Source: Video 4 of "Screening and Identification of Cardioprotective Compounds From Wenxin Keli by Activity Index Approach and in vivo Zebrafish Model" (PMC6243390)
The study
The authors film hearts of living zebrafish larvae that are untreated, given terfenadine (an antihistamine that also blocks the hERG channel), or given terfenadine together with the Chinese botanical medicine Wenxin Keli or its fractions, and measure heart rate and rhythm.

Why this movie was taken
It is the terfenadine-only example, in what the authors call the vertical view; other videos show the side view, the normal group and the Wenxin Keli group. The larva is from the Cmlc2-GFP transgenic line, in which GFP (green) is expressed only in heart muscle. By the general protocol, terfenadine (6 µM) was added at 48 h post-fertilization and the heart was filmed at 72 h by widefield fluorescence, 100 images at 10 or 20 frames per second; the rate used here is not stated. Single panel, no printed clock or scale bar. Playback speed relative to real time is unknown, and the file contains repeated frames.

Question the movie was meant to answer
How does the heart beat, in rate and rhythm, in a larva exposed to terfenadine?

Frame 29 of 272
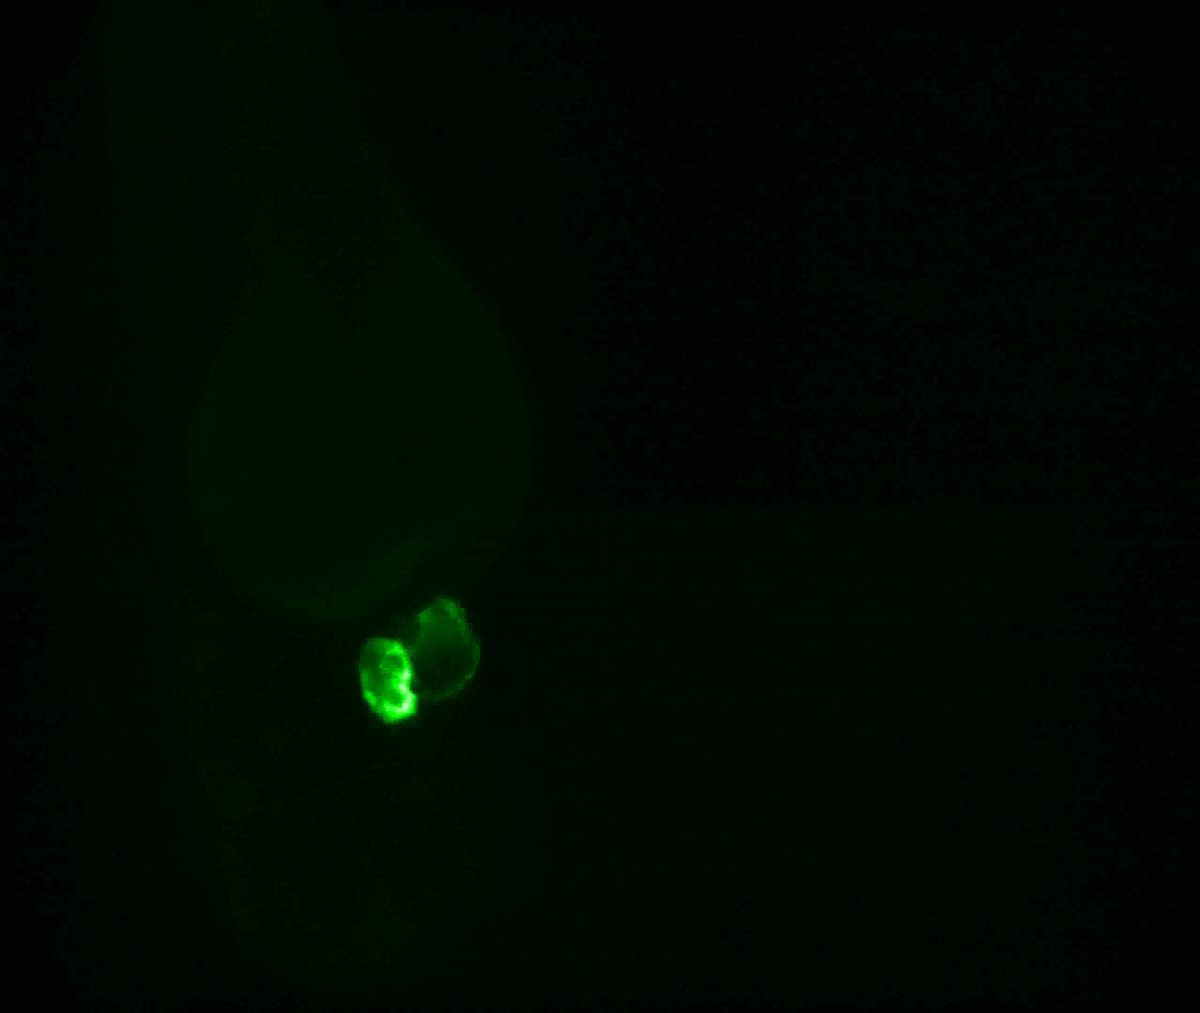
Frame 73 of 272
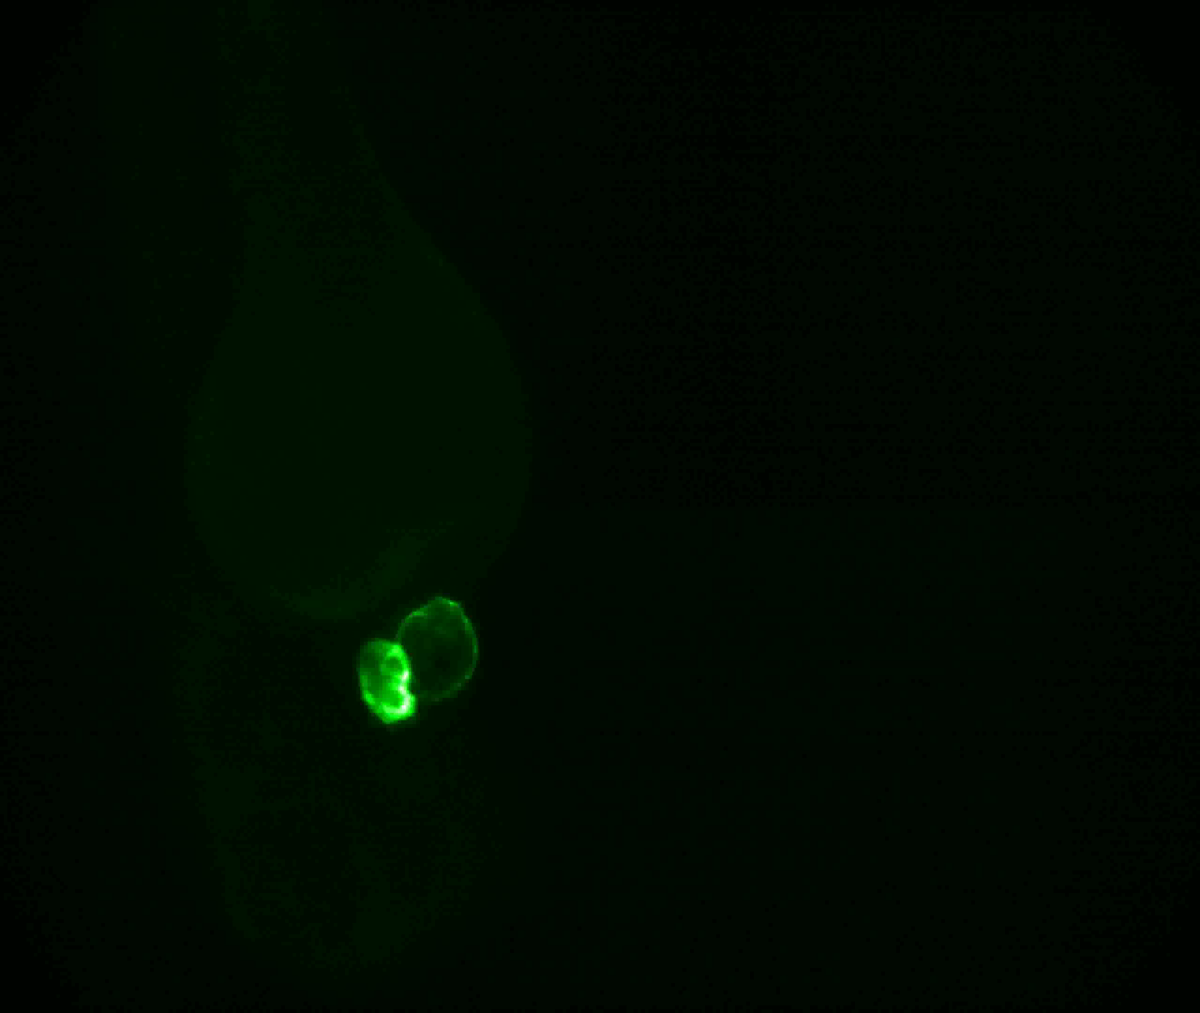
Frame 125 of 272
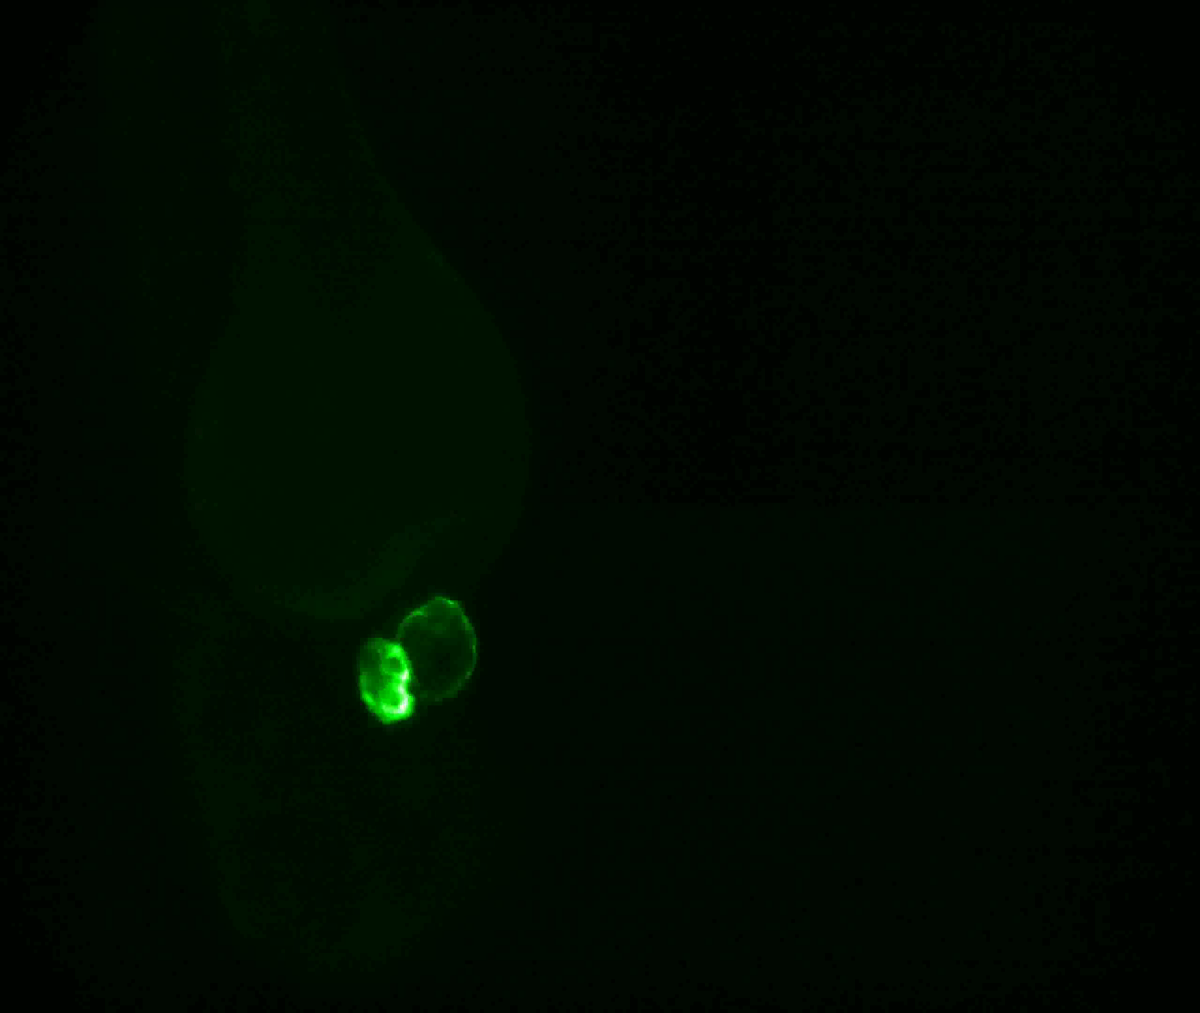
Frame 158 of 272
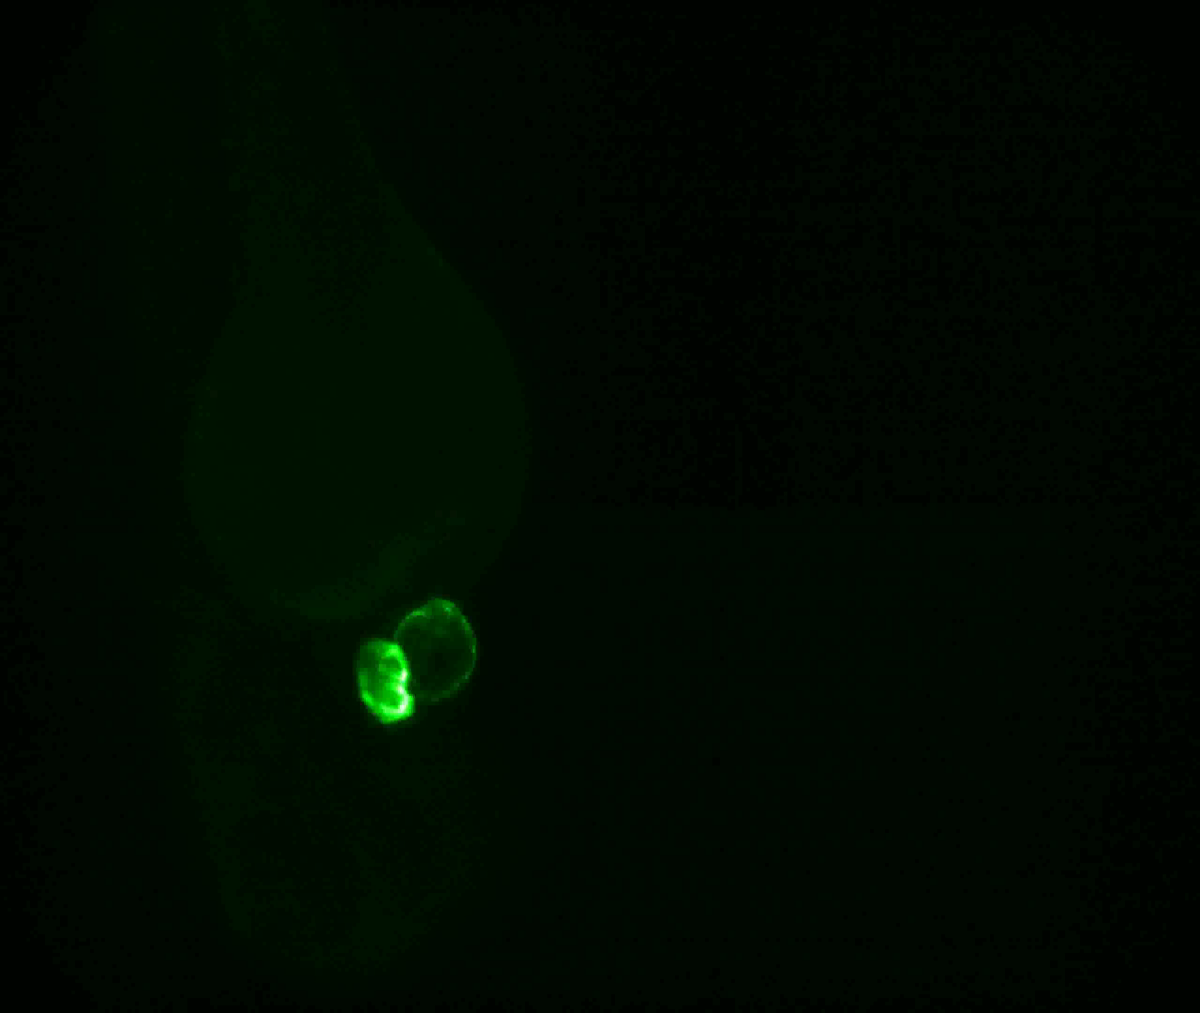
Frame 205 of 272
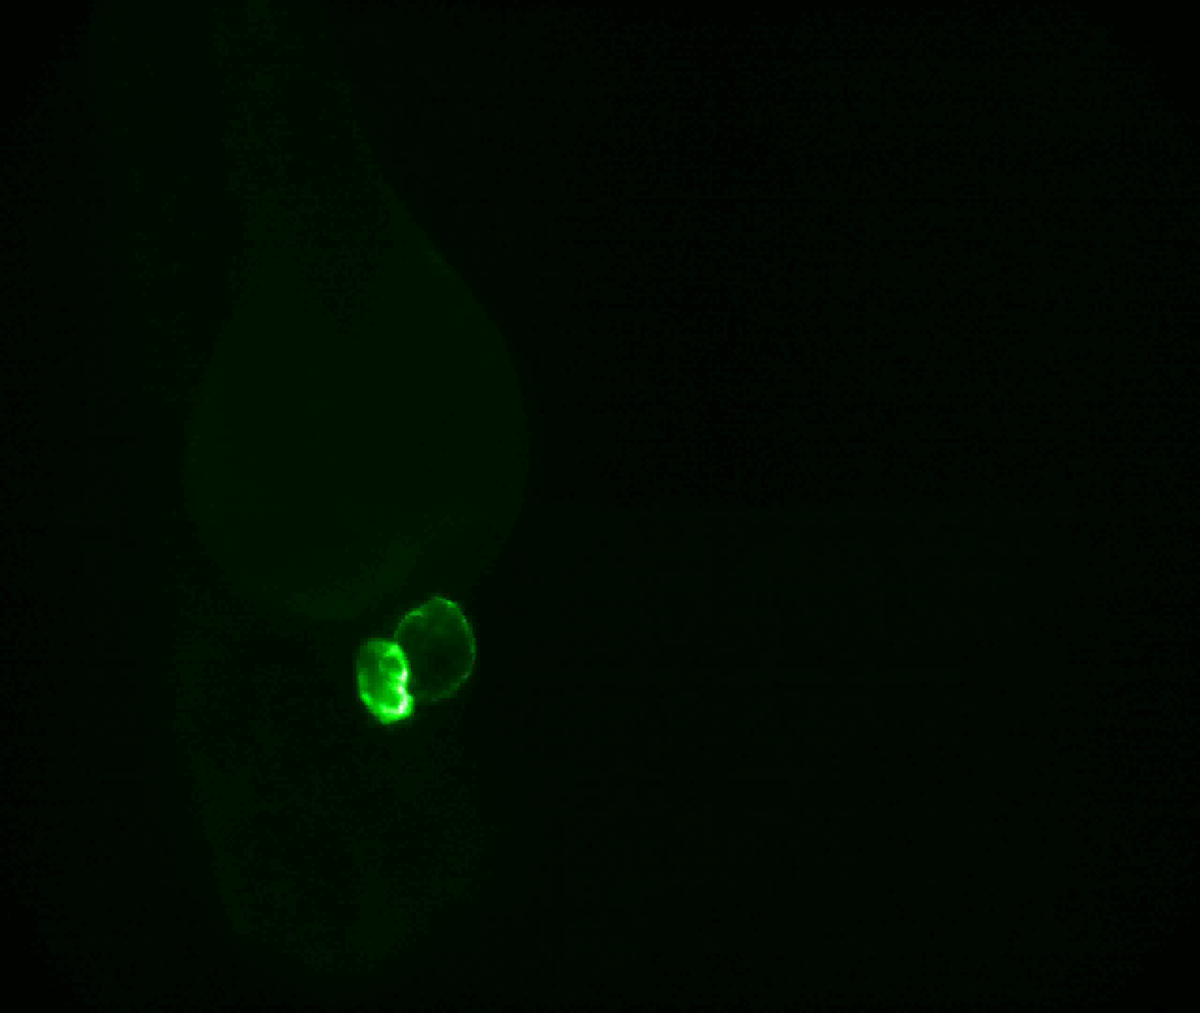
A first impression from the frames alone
One ventricular recovery time of about 49-53 frames may account for every answered and missed beat, including the odd 3:1 gap. The beat times in the notes give the delay from the atrial beat of the last response to each later atrial beat. Missed beats come at about 22 (beat 3), 49 (beat 4), 26 (beat 6), 27 (beat 8), 17 (beat 10) and 35 frames (beat 11). Answered beats come at about 78 (beat 5), 53 (beat 7) and 55 frames (beat 9). No answered delay is shorter than a missed one. The 3:1 gap then needs no extra mechanism: beat 3 came about 5 frames early, so beat 4 reached the ventricle just before it had recovered. The switch between 2:1 and 3:1 would be set by atrial timing, not by a change in the ventricle. Beat 12, about 53 frames after the last response, falls at the limit and its outcome is not filmed. The 49 versus 53 frame separation is close to the timing error of about 3 frames, so the threshold is suggestive only. A fixed recovery time fits established refractory block, but the film cannot place it in ventricular muscle or in the atrioventricular canal.

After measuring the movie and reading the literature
Drugged fish heart misses beats arriving too soon
In one terfenadine-treated zebrafish larva, the three ventricular responses that can be timed all came later after the previous response than any of the six missed beats, but only one missed beat tests whether a single recovery time is the reason.

The decisive tests for a fixed recovery time, timed stimuli with voltage or a long recording, cannot be done on this film. What can be checked is whether each beat's outcome follows its delay since the last ventricular response, in one larva.

The file holds 100 distinct images, each shown about 2.75 times. The atrium contracts twelve times. The ventricle answers beats 2, 5, 7 and 9, with a sustained shape change scoring 0.91-1.01 against 0.41 or less for the other seven scored beats. Beat 1 was the doubtful case, since an answer there would break the rule. A further test, how fast the signal beside the atrioventricular junction falls, places it with the missed beats, although one failed score had put it higher.

Nine beats have both a measurable delay and a filmed outcome, and all nine follow the order: six misses at 6.8-18.2 images, three answers at 19.3-28.4. But five of those misses are far below the limit. Only beat 4 tests it, and it would be the shortest of the four late delays one time in four. Across 28 atrial patches beat 4's delay is always shorter than beat 7's, yet by a median of only 0.67 image, less than one sampling interval. The order is confirmed; the threshold is suggestive.

One simple alternative fails. Missed beat 4 followed the longest atrial interval of all, so the time since the previous atrial beat does not decide the outcome. Chance failure near the limit, or early beat 3 disturbing the conduction path, remains open.

In the second terfenadine movie 11 of 11 timed beats are compatible, but none lies near 18-19 images. In one WXKL movie the ventricular signal alternates at 22 of 22 atrial peaks, a 2:1 pattern on a much shorter cycle. The normal movies show matching chamber frequencies, not scored beat by beat.

The visible contraction is over by about 6-8 images, but beats at 10-18 are missed. Unresponsiveness therefore outlasts contraction; whether it lies in ventricular muscle or the junction is untested.

The source paper reports atrioventricular block and plots grouped beats, without ratios or delays in what I read. Terfenadine causing 2:1 block through prolonged action potentials is known in zebrafish hearts, and the same principle is described in human long QT. What is left is a small, careful example of known biology.

A side lead: in Video 3 a short atrial interval follows 4 of 4 ventricular responses, in Video 4 only 2 of 4. Feedback from ventricle to atrium is possible but untested.

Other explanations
1. Fluctuating recovery or chance failure near the limit. For: one informative event, gap below one image. Against: nothing direct. About 30%.
2. Concealed conduction: early beat 3 partly entered the AV junction and delayed recovery, so beat 4 failed. For: beat 3 is early, and beat 4 failed despite the longest preceding interval. Against: not needed if the threshold is fixed. Not separable. About 15%.
3. Beat 1 truly answered, so the rule fails. For: score 0.41, one-image baseline, 0.56 in one failed score. Against: fast decay like missed beats. About 7%.
4. Timing or compression artefact. Against: the sign holds in 28 of 28 patches and the patterns of answered beats correlate 0.86-0.95. It could still erase the sub-image gap. About 3% for the whole order.
Site, a separate question: the visible response ends by about 6-8 images in Video 4, and the ventricular signal is displaced for 2-3 images in 4 of 4 responses in Video 3, yet beats at 9.6-18.2 images (Video 4) and 12.5-13.1 (Video 3) are missed. Refractoriness outlasts visible contraction. This leans towards the AV canal or lingering inexcitability, but motion is not voltage; undecided.

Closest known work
Nearest opened: PMC7844309 (passages), a review stating that 100 nM terfenadine prolonged the action potential by 58% in paced embryonic zebrafish hearts and produced 2:1 block as a result (citing Arnaout 2007, not opened). Same: drug, organism, recovery-limited response. Differs: paced and with voltage. Left as new: only the beat-by-beat delay ordering in a freely beating larva, with one 3:1 gap.
PMC2811208 (passages): human long QT; pseudo 2:1 block when the sinus interval is shorter than ventricular refractoriness, the same rule in principle.
PMC3429032 (passages): 2:1 block after zERG inhibition and in breakdance.
PMC3620317 (passages): larval ECG with terfenadine, QT prolongation and AV block; no delay rule in the passages read.
PMC10874987 (abstract only): fetal long QT with 2:1 alternating with 1:1.

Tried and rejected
Ventricular area thresholds: noisy, contaminated by the atrial wall. Response score with a baseline before the next beat: failed for answered beats 2 and 9. The AV-junction decay test is unreliable for beats 3 and 10, which start before the ventricle has relaxed. Preceding atrial interval as sole predictor: rejected by beat 4. Video 3 as a threshold test: no delays near 18-19. Conversion to milliseconds: frame rate unstated.

